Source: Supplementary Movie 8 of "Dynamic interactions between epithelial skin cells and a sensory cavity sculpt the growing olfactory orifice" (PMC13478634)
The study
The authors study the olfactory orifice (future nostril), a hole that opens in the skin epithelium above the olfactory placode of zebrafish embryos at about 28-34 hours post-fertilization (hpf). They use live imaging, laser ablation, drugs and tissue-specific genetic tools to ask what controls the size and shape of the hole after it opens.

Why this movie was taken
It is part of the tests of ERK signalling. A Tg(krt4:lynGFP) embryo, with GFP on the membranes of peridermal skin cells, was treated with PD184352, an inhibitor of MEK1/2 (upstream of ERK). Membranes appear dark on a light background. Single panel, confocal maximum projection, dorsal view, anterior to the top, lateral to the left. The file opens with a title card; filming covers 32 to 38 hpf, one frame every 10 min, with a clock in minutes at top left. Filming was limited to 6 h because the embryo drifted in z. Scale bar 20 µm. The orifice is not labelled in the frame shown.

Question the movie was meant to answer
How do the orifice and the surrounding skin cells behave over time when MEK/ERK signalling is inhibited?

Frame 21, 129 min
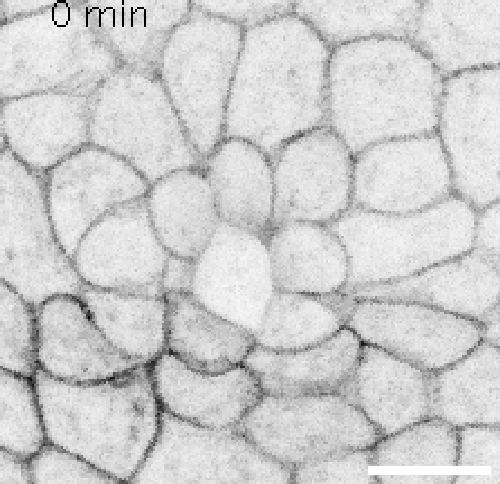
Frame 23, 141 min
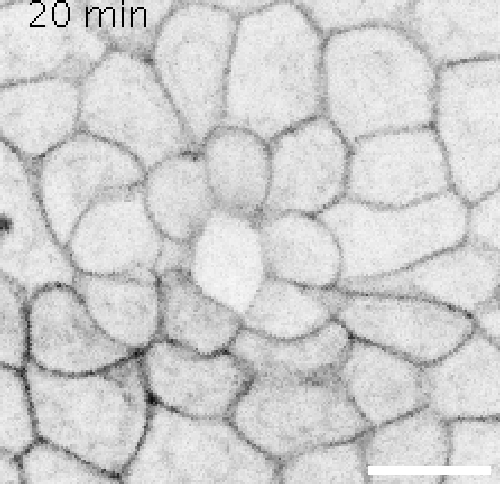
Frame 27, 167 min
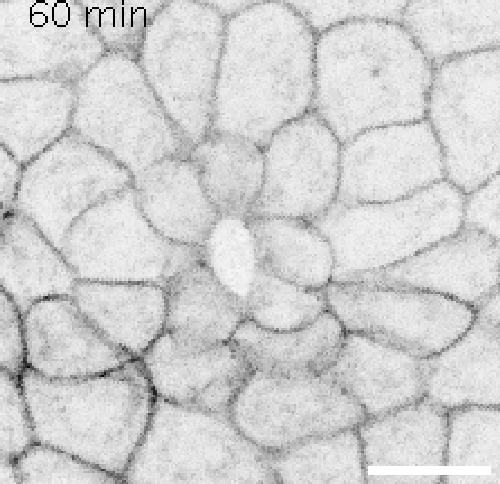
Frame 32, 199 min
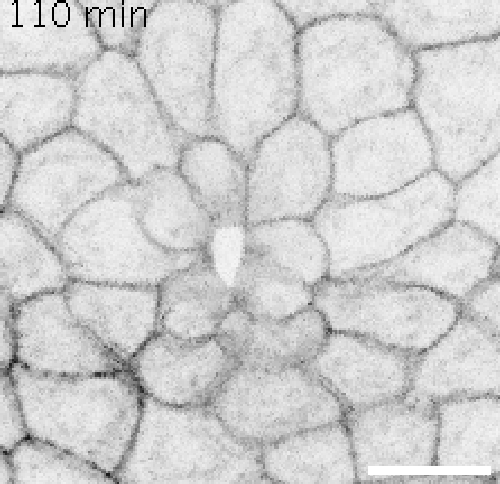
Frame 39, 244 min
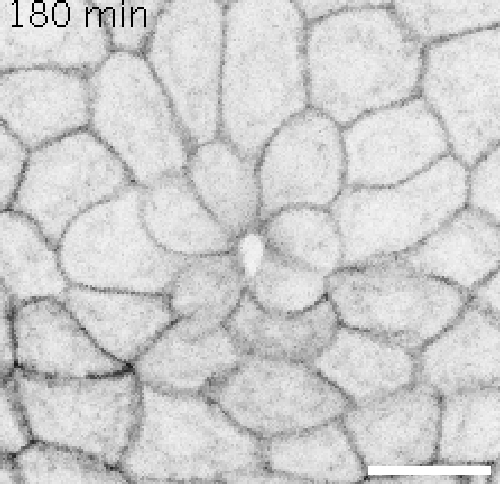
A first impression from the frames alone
With MEK inhibited, the orifice makes the shared early shrinkage but never switches to widening. Seen: the orifice falls from about 130 µm² at 0 min to about 33 µm² at 110 min and about 10 µm² at 360 min, while the surrounding periderm stays continuous and most outer cells keep their size. The untreated embryo of the same study also dips early, to about 60 µm² by 50 min, but recovers and ends near 220 µm². Inference: early narrowing does not depend on the drug; the missing step is a reversal after roughly 60 min. MEK/ERK would then be needed to expand the orifice or restrain its closure, rather than to start shaping it. One embryo of each kind.

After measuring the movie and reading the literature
MEK-blocked nostril shrinks; paper already reports it
In one zebrafish embryo treated with a MEK inhibitor, the newly opened nostril shrinks almost shut over six hours instead of growing; the paper already reports this across embryos, and its group averages do not show that normal embryos first share the same shrinkage.

What could not be tested comes first. Whether early narrowing is independent of ERK cannot be decided from one treated and one untreated embryo, and the available group averages speak against a general shared dip.

The opening in the skin really does close down in the one MEK-inhibited embryo filmed. Across four thresholds it measures 91-123 µm² at the start, 26-30 at 110 min and 7-9 at 360 min. The fall is visible by eye and the membranes stay in reasonable focus. The hole briefly doubled, from about 10 to 18 µm² near 210 min, before shrinking again. In the one untreated embryo, the authors' segmentation gives 127 µm² at the start, 59 at 50 min and 220 at 360 min. I first suspected that this dip was a drawing artefact. A separate threshold on the raw panel also falls, although it leaks into a neighbouring cell in the first frames. So the dip is probably real in that embryo, with uncertain size.

It does not generalise on the evidence available. In the paper's averages, nine wild-type embryos stay near 62 µm² for two hours and then rise to about 163. Eleven treated embryos also start near 62, begin to fall after about half an hour and reach about 30 (read by eye). Both movie embryos began unusually large. A dip in a minority could be hidden, because only means and error bars are shown. Drug treatment and filming both begin at 32 hpf, and loss of phospho-ERK is shown only at 48 hpf, so the early treated frames may precede full inhibition.

'Never switches to widening' holds only for this embryo up to 38 hpf. Fixed treated groups average about 60 µm² at 40 hpf and about 215 at 48 hpf, still smaller than controls. Growth is delayed and reduced, with partial or complete closure in some embryos.

That ERK supports expansion or restrains closure is the paper's own conclusion and is well supported for this drug. How it does so is not shown by the movie. The authors infer excess skin contractility; relaxing skin myosin enlarges otherwise untreated orifices with one driver, but under the inhibitor it rescues cavity shape and not orifice size.

The nearest other paper opened concerns Drosophila wounds, where ERK supports closure, the opposite direction. The finding is real but already reported and quantified in the source paper, so I score it low.

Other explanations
1. The two displayed embryos match by chance: both start unusually large (about 105-127 µm², around or above the upper error bar of a mean near 62) and fall for possibly different reasons. About 60%. For: flat wild-type mean. Against: both fall over the same 50 min.

2. A real early narrowing in some normal embryos, hidden by averaging. About 30%; raised after the raw panel of Movie 2 also showed a fall. Its independence from ERK would still be untested.

3. The Movie 2 dip is only a contour artefact. About 10%. For: blurred, overlapped early rim. Against: two contours agree on a fall.

Rivals 1-3 are alternatives for the apparent shared dip. The next three are separate questions.

4. Drug onset: treatment at 10 µM starts at 32 hpf, when filming starts. The early treated fall may precede full MEK block. Cannot be excluded; phospho-ERK loss is shown only at 48 hpf.

5. Focus or threshold artefact for the treated shrinkage: under 5%. The paper acknowledges z drift, which could alter the last few µm².

6. Fewer skin divisions as the sole cause: unlikely, since blocking them in skin left orifice growth normal in most cases. Blocking division in all tissues did reduce the orifice, so division in the placode remains possible. Simple delay does not by itself explain net shrinkage.

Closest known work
PMC13478634 (source paper, opened) is the nearest: same movie and result, with group curves and 40/48 hpf follow-up. What is left over is only the early dip in the single Movie 2 embryo.
PMC3226689 (opened): Drosophila wounds, where EGFR/ERK supports hole closure. Also ERK and an epithelial hole, but the opposite direction and a wound.
PMC4309897 (search abstract only): actomyosin tension closes epithelial gaps; no ERK test in the abstract.
PMC11195640 (search abstract only): FGF signalling needed for skate gill slits; a different opening.
The earlier orifice-opening paper (reference 17) was not found.

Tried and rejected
Focus, duplicate-frame and threshold artefacts for the treated shrinkage: rejected.
Contour artefact as the whole Movie 2 dip: tested on the raw panel and weakened, which went against my first reading.
Transient reopening near 210 min coincides with a nearby division, and a small rise after 310 min with further divisions. A mitotic-looking cell farther away at 20-50 min accompanies a fall. Two coincidences, one counterexample, one embryo, changes of 4-9 µm²: not claimed.
First watershed over-split cells. First area script crashed, replaced by a check.

